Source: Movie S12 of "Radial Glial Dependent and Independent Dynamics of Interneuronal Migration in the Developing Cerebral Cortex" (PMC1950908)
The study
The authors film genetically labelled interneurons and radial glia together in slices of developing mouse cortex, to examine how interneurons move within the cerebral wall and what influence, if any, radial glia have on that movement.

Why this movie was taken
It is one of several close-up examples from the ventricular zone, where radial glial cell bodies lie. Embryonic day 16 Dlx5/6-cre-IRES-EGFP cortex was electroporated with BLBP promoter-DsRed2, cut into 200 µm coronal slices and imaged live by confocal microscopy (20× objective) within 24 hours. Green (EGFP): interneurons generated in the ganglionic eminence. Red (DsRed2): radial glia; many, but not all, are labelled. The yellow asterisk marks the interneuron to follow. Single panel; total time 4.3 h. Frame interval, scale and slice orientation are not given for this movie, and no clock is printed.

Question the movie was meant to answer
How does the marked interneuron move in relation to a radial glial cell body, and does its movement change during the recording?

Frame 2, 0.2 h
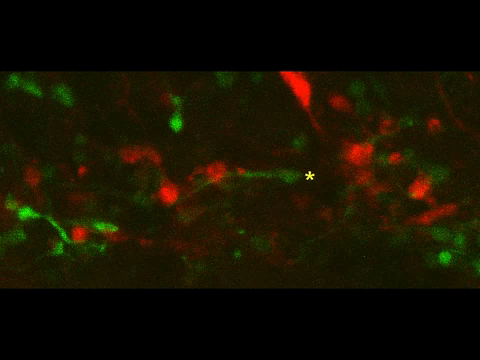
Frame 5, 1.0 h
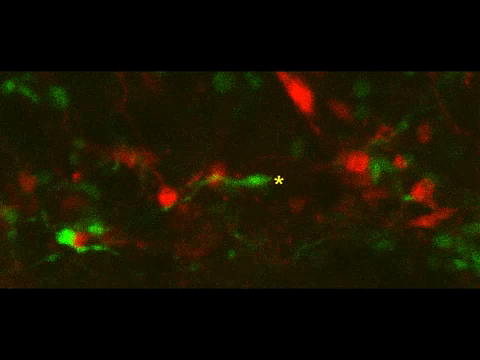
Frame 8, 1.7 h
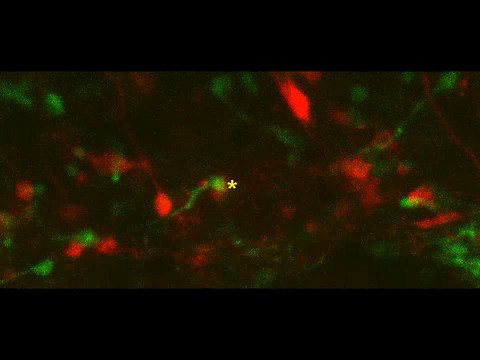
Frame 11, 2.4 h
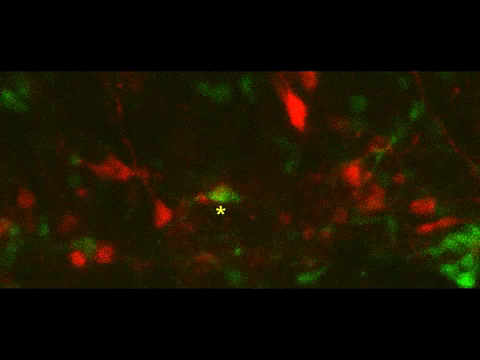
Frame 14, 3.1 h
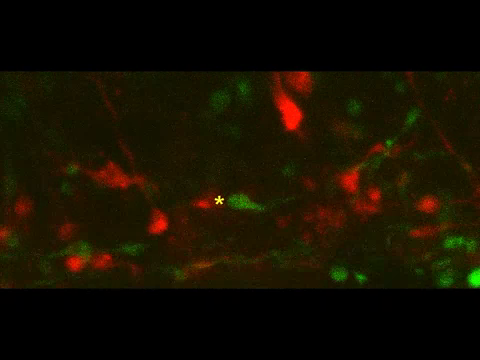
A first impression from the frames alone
The interneuron's soma stops at a glial soma that its leading process has already passed, and the process is lost before the cell turns back. Seen: by 1.0 h the process appears to cross the first glial soma. From 1.2 to 1.9 h the interneuron's soma stays there while the process reaches to or along the next glial body. The distal process is much fainter by 2.1 h, only a stub remains by 2.4 h, and the soma separates by 2.6 h. Inference: there may be two separate decisions, a hold on the nucleus at the first glial soma and a withdrawal signal received by the tip at or beyond the second. The glial body beside the soma would then not be the one that triggers the turn. Established: in migrating interneurons the process tip samples cues, and the nucleus moves in separate steps.

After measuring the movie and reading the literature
Neuron withdraws its front arm while turning back
One migrating neuron dwelt beside a labelled glial cell while its long front arm reached past it to a second one, and about an hour later the arm was withdrawn as the neuron went back the way it came, which is a known way for these neurons to reverse; the movie cannot say which glial cell, if either, caused it.

Interneurons crossing the ventricular zone sometimes turn round, and the marked cell does so here. The first reader noticed that its cell body and leading process are in different places when it turns. In this one cell that is right. With tissue drift removed, the cell body reaches the first labelled glial soma at 1.2 h, creeps about 12 pixels over the next hour while overlapping it, and steps back between 2.15 and 2.4 h. Its process had crossed that glial soma by 0.24 h and measurably lies at the next one from about 1.0 to 1.9 h, above all five control paths in each frame; by eye it was there earlier.

The process signal beside the second glial soma then drops from 40 to 13.5 to 4 grey levels in successive frames. The first drop comes before the cell body moves; the rest coincides with the first backward step. Field sharpness is steady, but the second glial soma itself dims by 14-20% in those two frames and recovers, so some local depth change cannot be ruled out. An opposite process is faint at 2.6 h and clear from 2.9 h.

That is a known way for interneurons to reverse: an opposite process becomes leading and the former leading process retracts. Nothing here requires two signals, and nothing shows which glial cell, if either, caused the turn. No z-stack, ablation or nuclear marker exists for this movie, many glia are unlabelled, and control MGE cells also reverse in co-culture. The paper's same-plane contact figure concerns an endfoot in another movie.

None of the five other movies opened repeats the reversal with process loss. One of five, S11, shows a related dissociation: the process extends across a glial strand while the cell body approaches from 92 pixels to about 43; the part beyond the strand fades from 14-22 to 6-7 grey levels by frames 12-13 (controls 2-4 from frame 8), and a branch follows the glia. There the control was as bright as 9-17 in frames 1-4, and late frames are contaminated. S6 replaces a process before clear glial contact, so process withdrawal is not specific to glial contact.

The paper reports the turn-back and its frequency (19.2%, Fig 3C), but not, in the passages and five figures viewed, the position of the process or the order of events. What remains is modest: in one cell, the place of the cell body alone does not describe all its apparent glial contacts. The observation stands; the two-decision reading is untested.

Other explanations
Trigger, alternatives within the account above: (a) two separate decisions, soma hold at glia 1 and tip withdrawal at glia 2, about 10%: for, the spatial separation (1 cell); against, long tip dwell; untested. (b) Glia 1 contact triggers the turn, the reading of the paper's legend, about 20%: for, slowing coincides with overlap from f6; against, the process had crossed it about 1 h before the soma arrived; contact in depth unknown. (c) Spontaneous, soluble-cue or unlabelled-cell trigger, about 70%: for, reversals occur in control MGE cells in co-culture and many glia are unlabelled; against, the dwell lies exactly on glia 1; no cue was measured. Imaging rivals: (d) the process tilts out of plane or belongs to another cell, under 10%: for, glia 2 dims in f10-11 and there are no z-data; against, steady sharpness, continuity with the soma, and a real reversal. (e) Interneuron and glia lie at different depths, no contact at all: not excluded; glia 1 fading makes it a live possibility.

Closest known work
Nearest: PMC4396449 (opened), a review: interneurons invert polarity, the trailing process becomes the new leading process and the older one retracts (citing Nadarajah 2002); a growth cone meeting a repulsive cue collapses and its branch retracts (citing Martini 2009). Same: retraction, opposite process, reversal. Left as new: only that in one cell the process lay over one labelled glial soma and reached a second one. PMC10695954 (opened): branches form from the soma or swelling, the former leading process retracts, polarity reverses; glia not addressed in the passages read. PMC11412908 (opened): reversals in control MGE cells in co-culture, and reversal frequency in slices. PMC1950908 (source, opened): the turn-back itself. PMC3236753 (opened): multidirectional migration, loosely related. PMC7642122 (search result only).

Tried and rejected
Drift as the cause of reversal (corrected, remains). Whole-field defocus (sharpness steady), though a local glia 2 dip at f10-11 remains. Bleaching (mean green falls 3.4% over f9-13; distal signal falls about tenfold). Repeated frames (only f2=f3). First tip tracer dropped and replaced by path tracing with shifted controls. My earlier claim that the tip was measurably at glia 2 by 0.24 h is reduced to by-eye. Movie S1 looks played twice in its file. S11 late frames contaminated by other cells. Nadarajah 2002, Martini 2009 and Britto 2009 were seen only as cited.

